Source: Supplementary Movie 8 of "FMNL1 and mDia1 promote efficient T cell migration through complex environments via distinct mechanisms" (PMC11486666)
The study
The authors compare two formins (proteins that polymerize actin), FMNL1 and mDia1, in mouse T cells, using knockout (KO) cells on flat surfaces, in 3D collagen gels and in lymph nodes, with and without drugs acting on the cytoskeleton.

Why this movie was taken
It is the vehicle (DMSO) control, in low-density collagen, for an experiment with nocodazole, a drug that destabilizes microtubules. Activated T cells of three genotypes were labelled with different whole-cell dyes (CFSE, CTV or CTFR) and embedded together in 0.5 mg/mL collagen with 100 ng/mL of the chemokine CXCL10, then incubated at 37°C for 2 hours. Single panel: WT cyan, FMNL1 KO red, mDia1 KO green. The colours mark genotype only, not formin or actin. Lines are software tracks of the path over the prior 10 minutes. Time-lapse confocal, apparently maximum Z-projections (Z-step 3 µm), about 30 s apart; clock 0:00 to 25:10 (min:s). Scale bar 50 µm.

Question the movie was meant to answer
How do T cells of the three genotypes move in low-density collagen without the drug?

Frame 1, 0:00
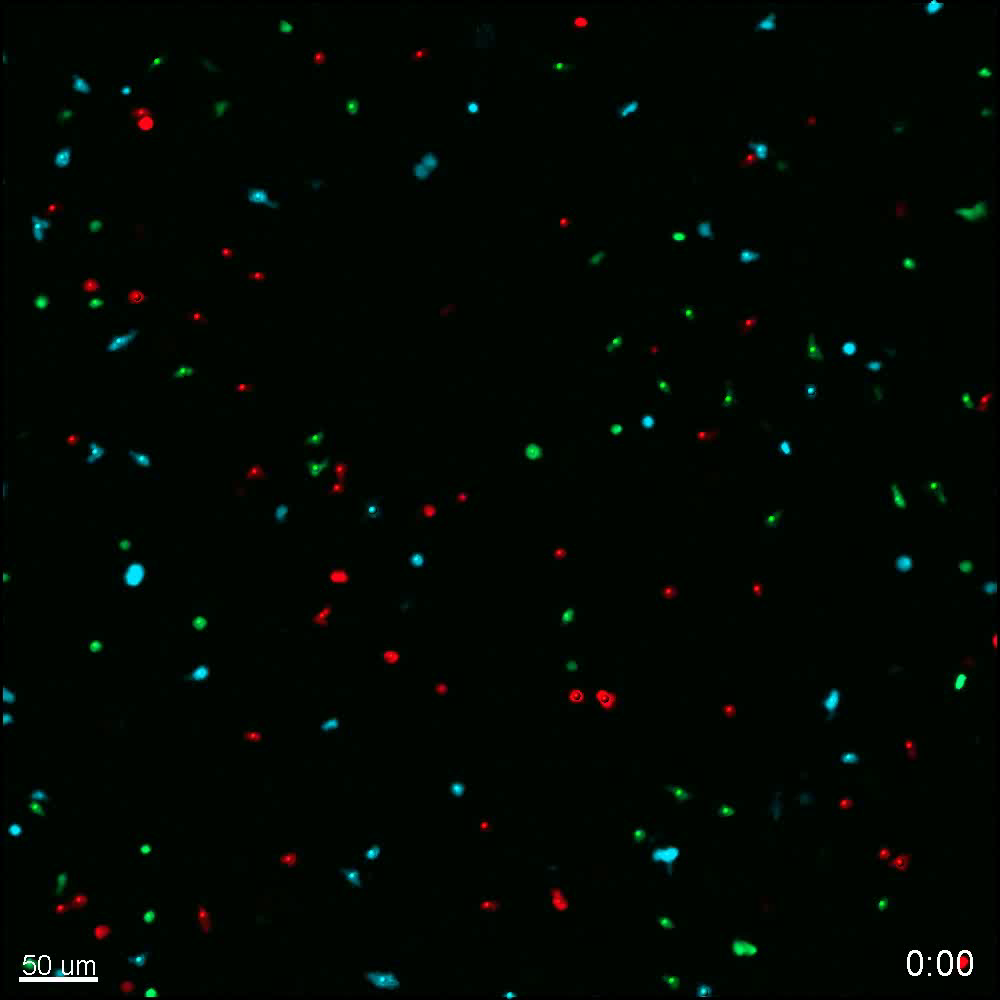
Activated mouse T cells of three genotypes, wild type, FMNL1 KO and mDia1 KO, share one sparse collagen gel, so all meet the same fibres and CXCL10. Activated T cells generally sense CXCL10 through CXCR3 and crawl in an amoeboid way: actin polymerization extends the front, while myosin II contracts the cortex and pulls in the rear, often drawn out as a uropod. At 0.5 mg/mL the pores are probably wide enough that squeezing the nucleus through is seldom limiting, so speed should depend more on polarity, protrusion and grip on fibres. FMNL1 and mDia1 both build unbranched actin filaments, and each knockout tests what the remaining machinery can do. Without nocodazole, microtubules should be intact, giving the baseline for the drug.

After two hours in the gel, each population is a mixture. Some wild-type cells are elongated or irregular with tapered extensions, several mDia1 KO cells trail a thin tail, and a few FMNL1 KO cells are stretched, so neither formin seems strictly required for polarized shape. Rounded cells, which may be resting, unpolarized or dying, occur in all three. Many FMNL1 KO cells look small and compact, but different dyes and brightness make size comparisons unsafe. With no track history yet, motility cannot be judged.

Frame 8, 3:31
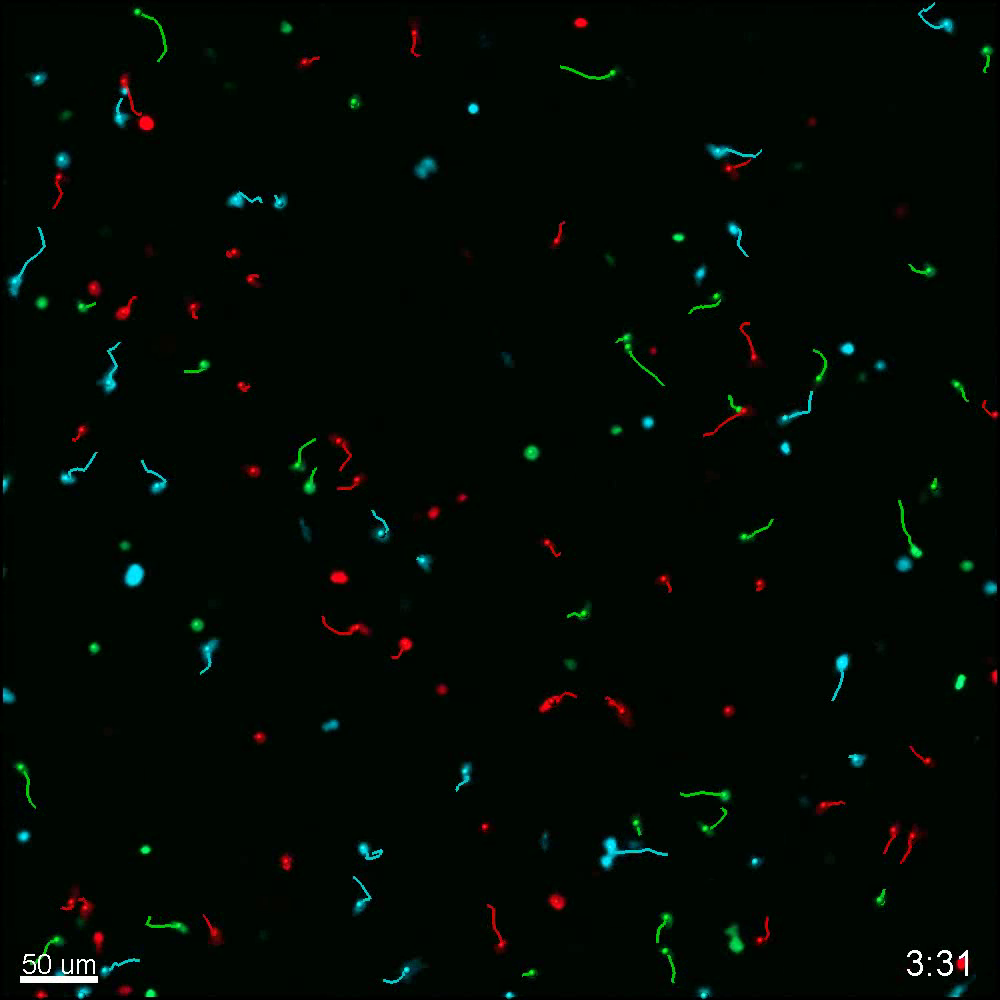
Cells of all three genotypes are crawling, so losing either FMNL1 or mDia1 alone does not abolish motility in this sparse gel. The longest paths in each genotype span roughly 30-40 µm in 3.5 minutes, about 10 µm/min. Just over 40% of cells in every genotype end within 5 µm of where they began, so the formins do not yet separate movers from non-movers. The runs differ more: nearly half of wild-type cells have displaced more than 15 µm, against about a fifth of FMNL1 KO and three tenths of mDia1 KO cells, which may hint at weaker protrusion or polarity in the mutants.

Neighbouring cells head in different directions, consistent with CXCL10 mixed through the gel stimulating movement without a shared gradient. Curved and kinked paths probably reflect fibre guidance and shifts in the leading edge. Rounded cells of every genotype stay in place, arguing against gel drift.

Migration is also intermittent: one mDia1 KO cell advances for about two minutes, then nearly stops, while an FMNL1 KO cell stays put before setting off after 2:31. Two neighbouring rounded FMNL1 KO cells elongate and crawl apart, so rounding can be temporary, and cells lacking FMNL1 can still repolarize, probably through remaining actin nucleators and myosin II.

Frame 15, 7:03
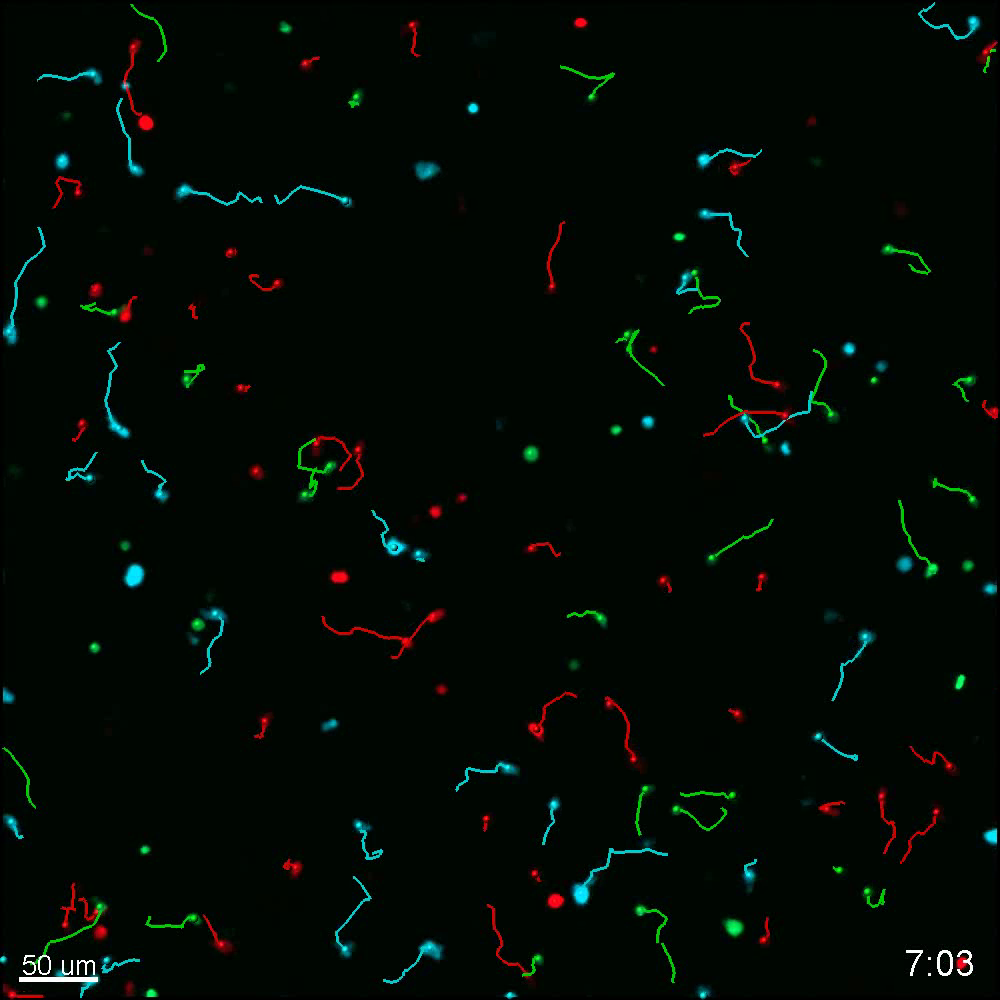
Migration continues in all three genotypes, but longer paths now separate sustained runs from local searching. Two neighbouring wild-type cells head in opposite directions, covering about 35 and 44 µm in 3.5 minutes, which probably reflects stable front-rear polarity and again argues against a shared gradient. A wild-type cell that earlier stayed put has crawled about 35 µm, so pausing is reversible in this genotype too.

Several mDia1 KO cells double back or turn sharply, while another runs nearly straight for over 25 µm. They can therefore hold a polarity axis, and the turns may reflect a new leading edge or blocked fibre paths; a wild-type cell also reverses, so this is not specific to mDia1 loss.

Of the two FMNL1 KO cells that crawled apart, one continues about 30 µm while the other compacts and stalls. Other FMNL1 KO cells make long runs. Around half of the cells in every genotype shift less than 5 µm, and about a third of each exceed 15 µm, so over this interval neither mutant stands clearly apart from wild type.

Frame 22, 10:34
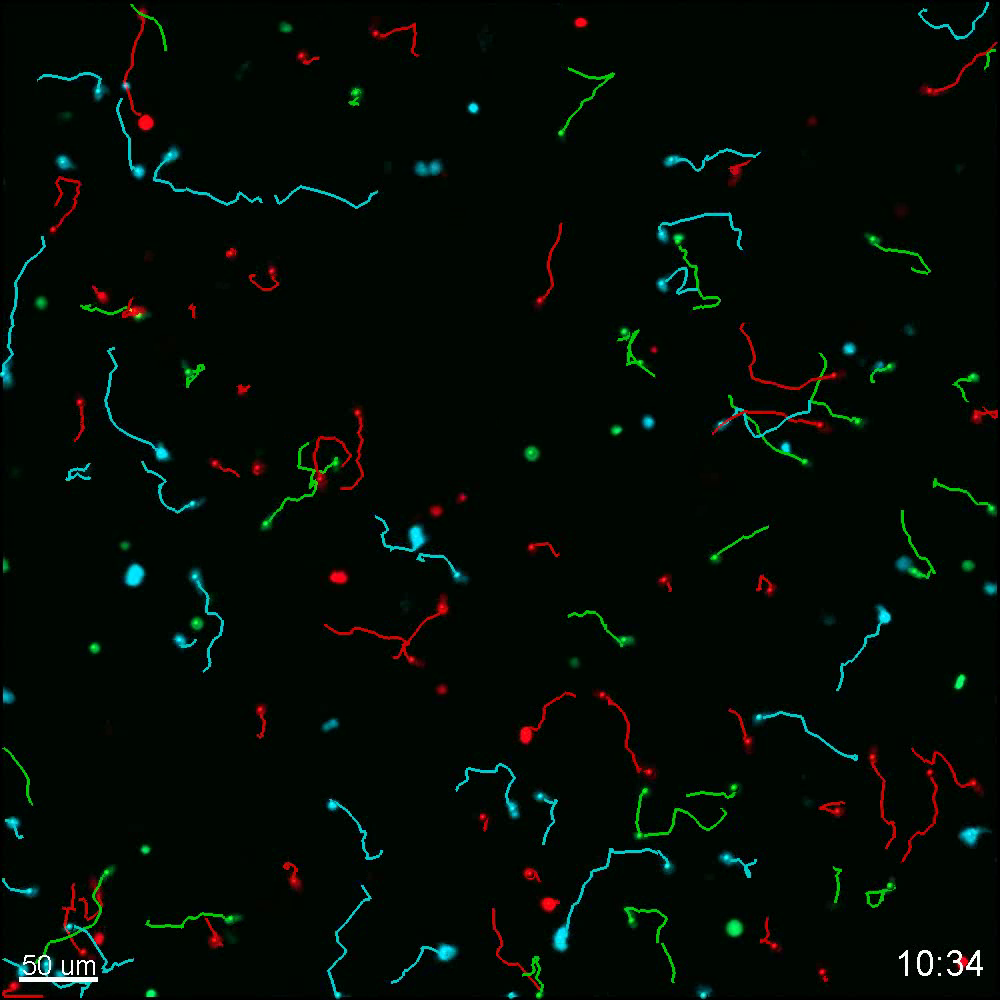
Individual cells keep switching between crawling and stalling, while overall migration stays similar, so the main thing changing is each cell's polarity. An FMNL1 KO cell covers roughly 40-45 µm, matching the best wild-type run of about 40 µm. Its surviving actin machinery can therefore support fast crawling; any deficit may lie in how many cells run or how long they keep running.

Both members of the separated FMNL1 KO pair are now slow. The former runner, which had covered about 30 µm over the previous interval, adds only about 12 µm. Its compact neighbour elongates around 9:03-9:34, then rounds again by 10:04 after gaining about 8 µm, perhaps from poor traction or a failed front.

An mDia1 KO cell leaves a knot of local turns for a run of about 30 µm, showing that directional persistence can recover. Two thirds of mDia1 KO cells nevertheless shift less than 5 µm here, against just under half of wild-type and FMNL1 KO cells. Wild-type cells also stall or turn sharply, so neither behaviour is mutant-specific. Paths now drop segments older than 10 minutes, so shortening need not mean slowing.

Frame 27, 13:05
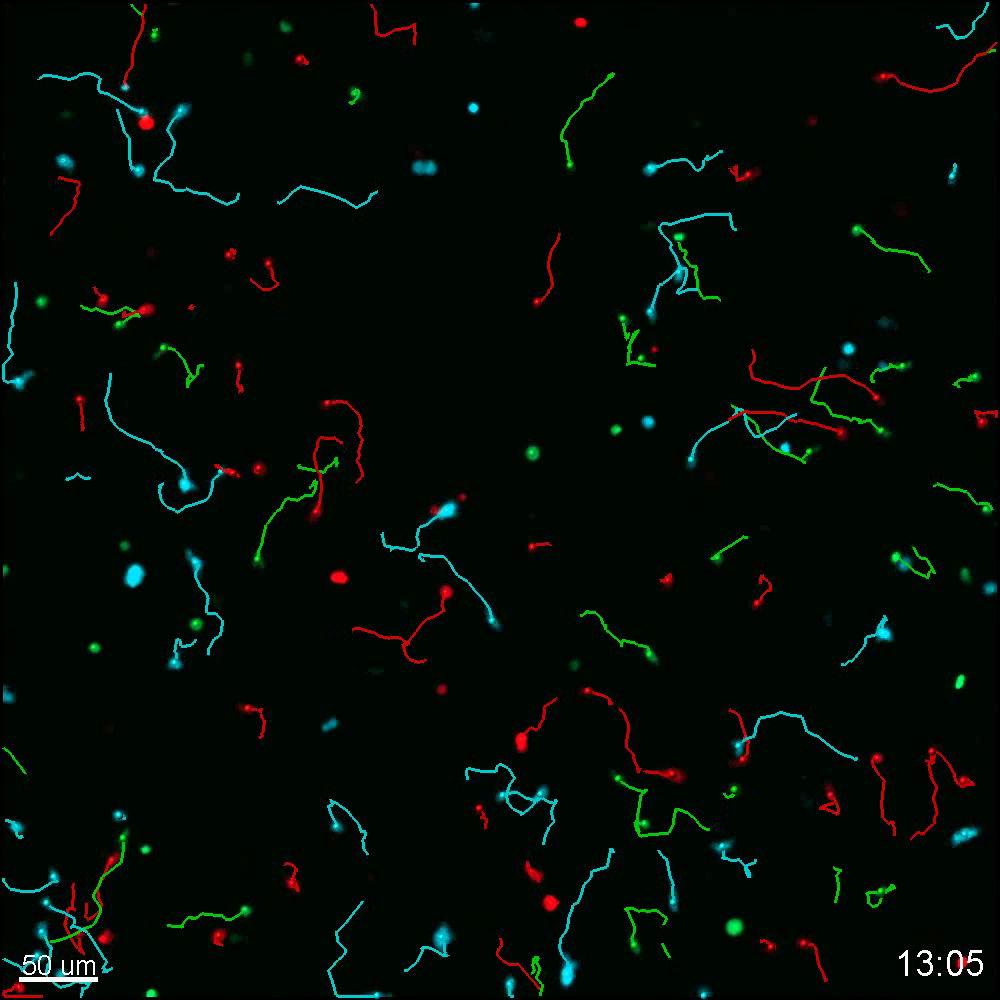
Wild-type cells keep up their pace, while most cells of both knockouts pause. In these 2.5 minutes about 60% of FMNL1 KO and mDia1 KO cells shift less than 5 µm, against 40% of wild-type cells, and runs beyond 15 µm are two to three times commoner in wild type. Cells of each genotype still stop, restart and turn.

One wild-type cell shows a restart most clearly: after crawling earlier and then pausing near 9:00-10:00, it is already stretched along a new axis at 10:34, broadens by about 11:35, elongates again and crawls roughly 25 µm toward two rounded FMNL1 KO cells, which barely move. This fits a new protruding front and contractile rear, though neither actin nor myosin is labelled. Its wild-type neighbour runs about 36 µm in the opposite direction, near 14 µm/min, while another wild-type cell turns back sharply.

Two FMNL1 KO cells each advance about 30 µm, or 12 µm/min, so cells lacking FMNL1 can move quickly once polarized. Another FMNL1 KO cell fades from view, probably by leaving the imaged depth, so its loss need not mean death.

An mDia1 KO cell escapes a tight knot of turns and moves about 20 µm, again showing that local searching is reversible without mDia1.

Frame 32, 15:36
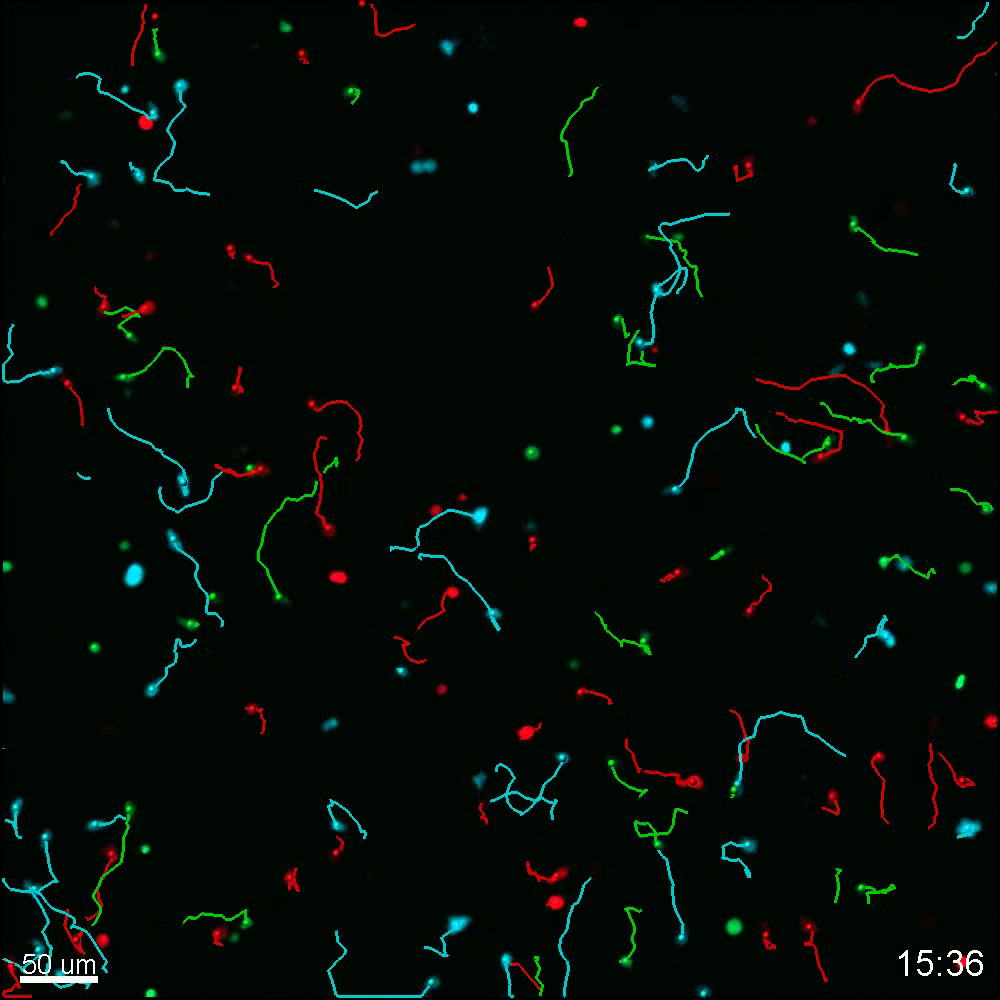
The genotypes separate most clearly here: about 43% of wild-type cells displace more than 15 µm in 2.5 minutes, but only about one in ten FMNL1 KO or mDia1 KO cells does, and nearly 70% of both mutants shift less than 5 µm. Both formins may therefore help keep a front advancing, although a gap over one short interval could partly be chance.

The restarted wild-type cell crawls another 20 µm or so past the two rounded FMNL1 KO cells, mostly by about 14:36, then slows and compacts. Its fast wild-type neighbour stalls and backs up by about 10 µm, so even a strong run ends within minutes. Two wild-type cells that shared a patch of gel part in opposite directions, the faster covering about 28 µm; contact repulsion is possible, but so is chance.

One mDia1 KO cell runs about 27 µm, near 11 µm/min, and another curves smoothly without stopping, so losing mDia1 prevents neither fast nor sustained crawling. Of the two fast FMNL1 KO cells, one curves on for about 23 µm, while the other bends sharply onto a new axis and a third cell beside it partly doubles back. Those turns probably reflect a new leading edge or fibre obstacles.

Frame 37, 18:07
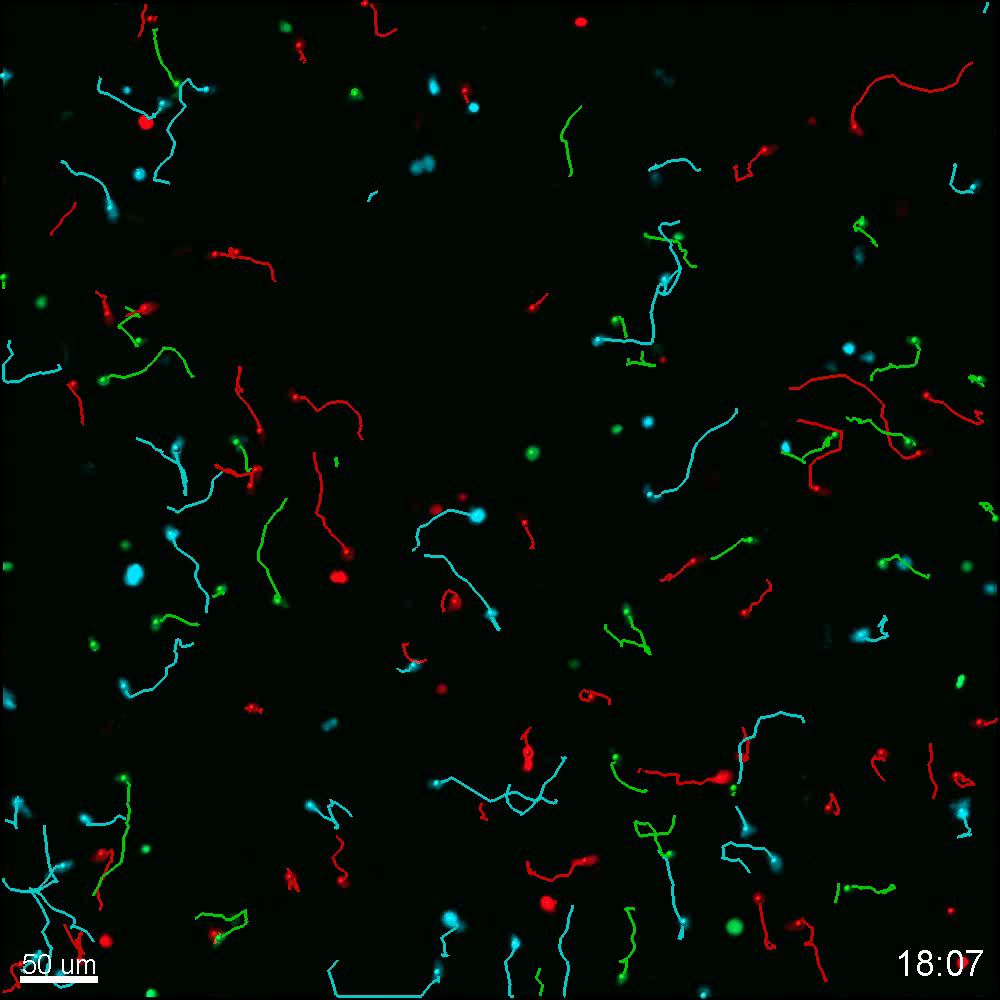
Stalled cells of the FMNL1 KO population restart in this interval, so poor movement in some of them reflects a temporary state rather than a fixed inability. One that had barely moved extends a run of about 28 µm, near 11 µm/min, and a second leaves a small tangle of turns to travel about 25 µm. A third, initially rounded, elongates by about 16:37 and advances roughly 15 µm, fitting renewed front-rear polarity. Others remain parked, but about half of FMNL1 KO and half of wild-type cells shift less than 5 µm here, so parking is not a sign of FMNL1 loss.

Wild-type cells show the opposite transition: the restarted cell and its formerly fast neighbour now stay almost in place. Another wild-type cell reverses sharply, backtracking about 25 µm. One appears to pass a stationary mDia1 KO cell and continue, despite a break in its track, so proximity to another T cell need not stop migration.

Among mDia1 KO cells, one crawls nearly straight for about 20 µm while another turns back sharply, so both behaviours persist without mDia1.

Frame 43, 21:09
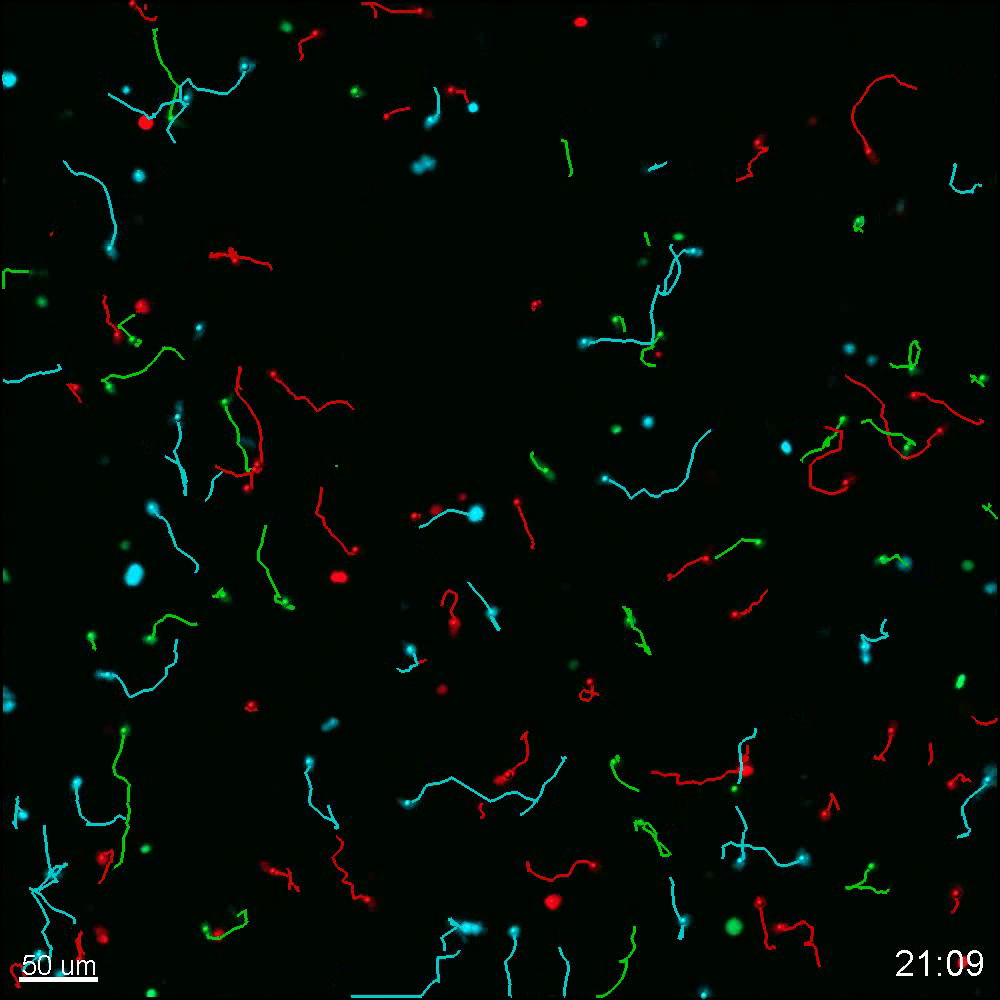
Rounded and stalled cells keep re-entering the migrating pool, now most clearly among mDia1 KO cells. One rounded mDia1 KO cell that had stayed put since the start elongates around 20:08 and crawls about 15 µm by 21:09, so these cells too can break symmetry without mDia1, probably through FMNL1 or other actin nucleators along with myosin II. Other mDia1 KO cells sustain runs of roughly 25-30 µm, near 10 µm/min, matching the best wild-type runs. Such runs are rare, though: about two thirds of mDia1 KO cells shift less than 5 µm, against half of the other two genotypes.

An FMNL1 KO cell that had been circling elongates and leaves its loop for about 10 µm, a large, stretched one advances about 20 µm, and a third near the edge of the field covers about 34 µm, so FMNL1 is not strictly needed to exit local searching or to run fast. Elsewhere, an FMNL1 KO cell and an mDia1 KO cell end their long runs and shift only a few micrometres.

The wild-type cell that had restarted and its formerly fast neighbour remain parked, so a stall can last several minutes even with both formins.

